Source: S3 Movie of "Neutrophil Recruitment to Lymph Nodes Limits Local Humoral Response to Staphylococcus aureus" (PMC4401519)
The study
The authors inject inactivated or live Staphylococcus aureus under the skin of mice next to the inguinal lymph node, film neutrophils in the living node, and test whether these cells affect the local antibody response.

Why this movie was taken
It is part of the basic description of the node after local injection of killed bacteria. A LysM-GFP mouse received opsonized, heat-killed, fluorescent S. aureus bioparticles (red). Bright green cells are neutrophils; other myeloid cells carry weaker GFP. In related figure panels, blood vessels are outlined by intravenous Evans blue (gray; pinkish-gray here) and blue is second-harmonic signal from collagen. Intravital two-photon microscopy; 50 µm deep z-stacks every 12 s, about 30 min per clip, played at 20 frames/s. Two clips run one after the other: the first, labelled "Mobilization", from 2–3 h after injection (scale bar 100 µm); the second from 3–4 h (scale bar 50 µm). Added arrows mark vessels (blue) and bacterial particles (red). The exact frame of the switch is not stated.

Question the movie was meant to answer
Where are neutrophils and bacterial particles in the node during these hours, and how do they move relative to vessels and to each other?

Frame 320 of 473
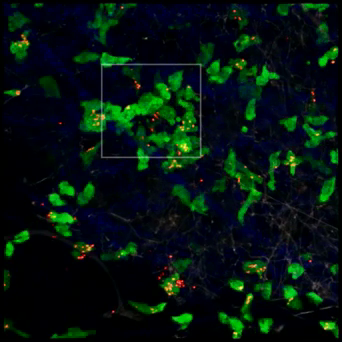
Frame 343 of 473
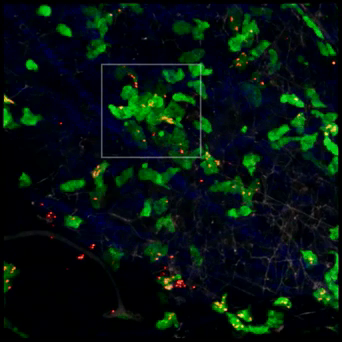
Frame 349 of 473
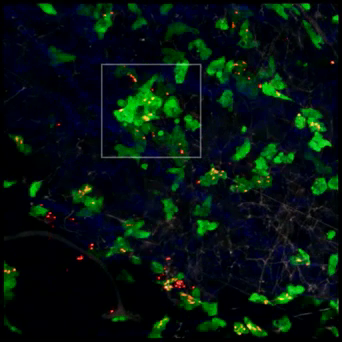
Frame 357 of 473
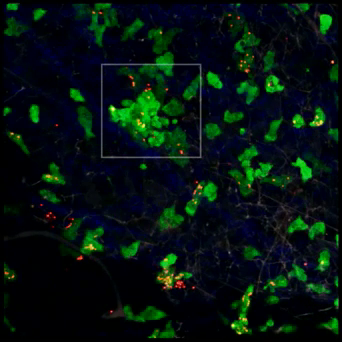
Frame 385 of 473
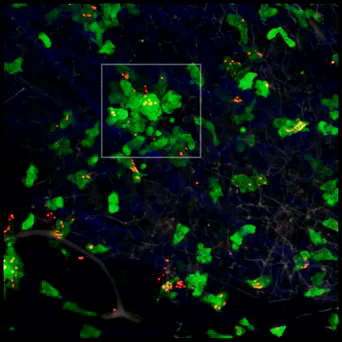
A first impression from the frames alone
Particle chains travel without a bright neutrophil body, with a stop and possible hand-over. Seen: one chain moves about three neutrophil lengths toward the swarm and stops beside a dim cell, where a bright neutrophil reaches one particle by 349. From about 378 a chain leaves this neighbourhood and reaches the swarm edge by 405-419. Inference: a GFP-dim motile phagocyte, perhaps a monocyte or dendritic cell, carries bacteria and may share them. Established: such cells can carry antigen in lymph nodes. This was raised in the summary and still ranks high because it bears on antigen supply for the antibody response.

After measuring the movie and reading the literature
A dim cell appears to carry bacteria
In one mouse lymph node, a short row of killed bacteria moved without a bright neutrophil around it, paused beside a dim particle-filled cell, and a similar row later left that spot and reached the edge of a neutrophil cluster; whether one carrier made both journeys, and what cell it was, is unknown.

The tests that would name the carrier (Ly6G or other labels, the z-stack, raw intensities) cannot be run here, so the cell type stays open.

What is seen agrees with the first reader. In the swarming clip a row of 2-3 red particles moves about 42 px from the right between frames 324 and 345, with little green around it (median 11-22 against a background near 7). It stops beside a dim large cell and near another dim cell that is full of particles. A bright neutrophil overlaps it at 347-353 and moves off. A row of 2-3 particles then leaves the same place from about 376, travels to (190,71) by 410, and rests inside the corner of the swarm box. Around this outbound chain, green is only 4-6 levels above the same place at other times, as a faint moving halo. With red masked out, its green value is 17-28; a chain in a bright neutrophil gives about 97-108.

My first draft denied this. Its region and track-length limits excluded these chains, and its cut-off was weakened by red bleed into green. It was right only for most longer tracks: 79% of 640 strict frames have green above 109, against 15% at random places. Chain A, with a bright host, skirts the swarm and leaves.

The best reading is a motile cell with very low LysM-GFP. Raw red peaks of 198-241 match or exceed those in bright cells (median 200), which argues against great depth. It does not exclude it: red is near saturation and green may scatter more. Speed does not help, since dim and bright carriers step alike. A weakly labelled neutrophil or a lymphocyte with opsonized particles on its surface also remains possible.

Exchange is not shown. Identity is lost among the particles of the dim cell at 358-366, so the inbound and outbound carriers may differ. At 396-404 the outbound chain splits next to a bright neutrophil, but its particles are together again by 408.

Such carriers are rare: 13 of 408 moving tracks fall below 30, and four of these are pieces of the two chains. No other movie tests it.

The source paper credits neutrophils with carriage, but its S2 Fig F shows about 17% of particle-positive cells are not Ly6G+. The nearest other paper opened shows LysM-GFP neutrophils carrying influenza particles in a node. What remains is one or two clear filmed examples of a dim carrier, worth a labelled repeat, without evidence of sharing.

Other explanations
1. Neutrophil that is deep or out of focus (about 20%). For: dim region, projection. Against: unattenuated red; bright neutrophils cross the same xy positions.
2. Neutrophil with weak or lost GFP, for example aged or dying (about 15%). For: LysM-GFP varies between cells. Against: sustained directed motion; no test available.
3. Lymphocyte, such as a B cell, with opsonized particles on its surface (part of the 55%). For: B cells would be GFP-negative; particles trail the faint halo. Against: a faint green halo above reference in up to 14 of 14 frames. No label; from general knowledge, untested.
4. Extracellular particles dragged by fibres or flow (about 10%). For: fibres lie along part of the inbound path. Against: drift under 2 px, turns, a stop, a faint halo that moves with chain C.
5. Hand-over between live cells (about 5-8%). For: contact at 347-353 and again at 396-404, when chain C splits and one particle lies against a bright neutrophil. Against: at 408 the particles are together again and the neutrophil moves on.
6. Ordinary bright neutrophil as carrier: rejected for these two chains, but correct for chain A (332-418; host GFP medians 130-171), which skirts the swarm and leaves.

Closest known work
PMC4401519 (source, opened): same tissue and particles; reports neutrophil carriage and small non-neutrophil positive fractions; differs because no moving dim carrier is described.
PMC6881817 (opened, passages): LysM-GFP two-photon imaging in popliteal node; neutrophils carry inactivated influenza for hours. Nearest for within-node transport; there the carrier is a GFP+ neutrophil.
PMC4479041 (opened, passages): neutrophils carry killed S. aureus in skin lymphatics and are the main bacteria-containing cell in the node.
PMC6746390 (opened, passages): fungal spores pass from neutrophil to macrophage by tethered contact; the standard a hand-over would have to meet, not met here.
Left as new: only that, in this movie, two particle chains move with almost no GFP body and one reaches the swarm. B-cell transport literature was searched but none opened.

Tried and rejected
First draft: 'every tracked frame sits on a green body'. Withdrawn. With looser tracking (5 frames, 8 px), 133 of 1,396 frames in the same region have local GFP below 60 and 10 of 116 tracks have medians below 80, some being jittering static particles. Its GFP<40 test was too weak because of red bleed; with red masked, 38 of 408 moving tracks are below 40. Null tests for crowding: GFP above 67 at 98.9% of the strict mobile-particle positions, 55.9% at the same places at other times, 25.5% at random places, so most longer moving tracks do have a green host. First assigned the finding to chains A and B, which do not match the described stop and departure. Checked a drop and pick-up at (58,124): not clean. Red-green co-attenuation over long tracks: weak (rho 0.13, p=0.13). Neither the path between 358 and 366 nor particle number could be followed.

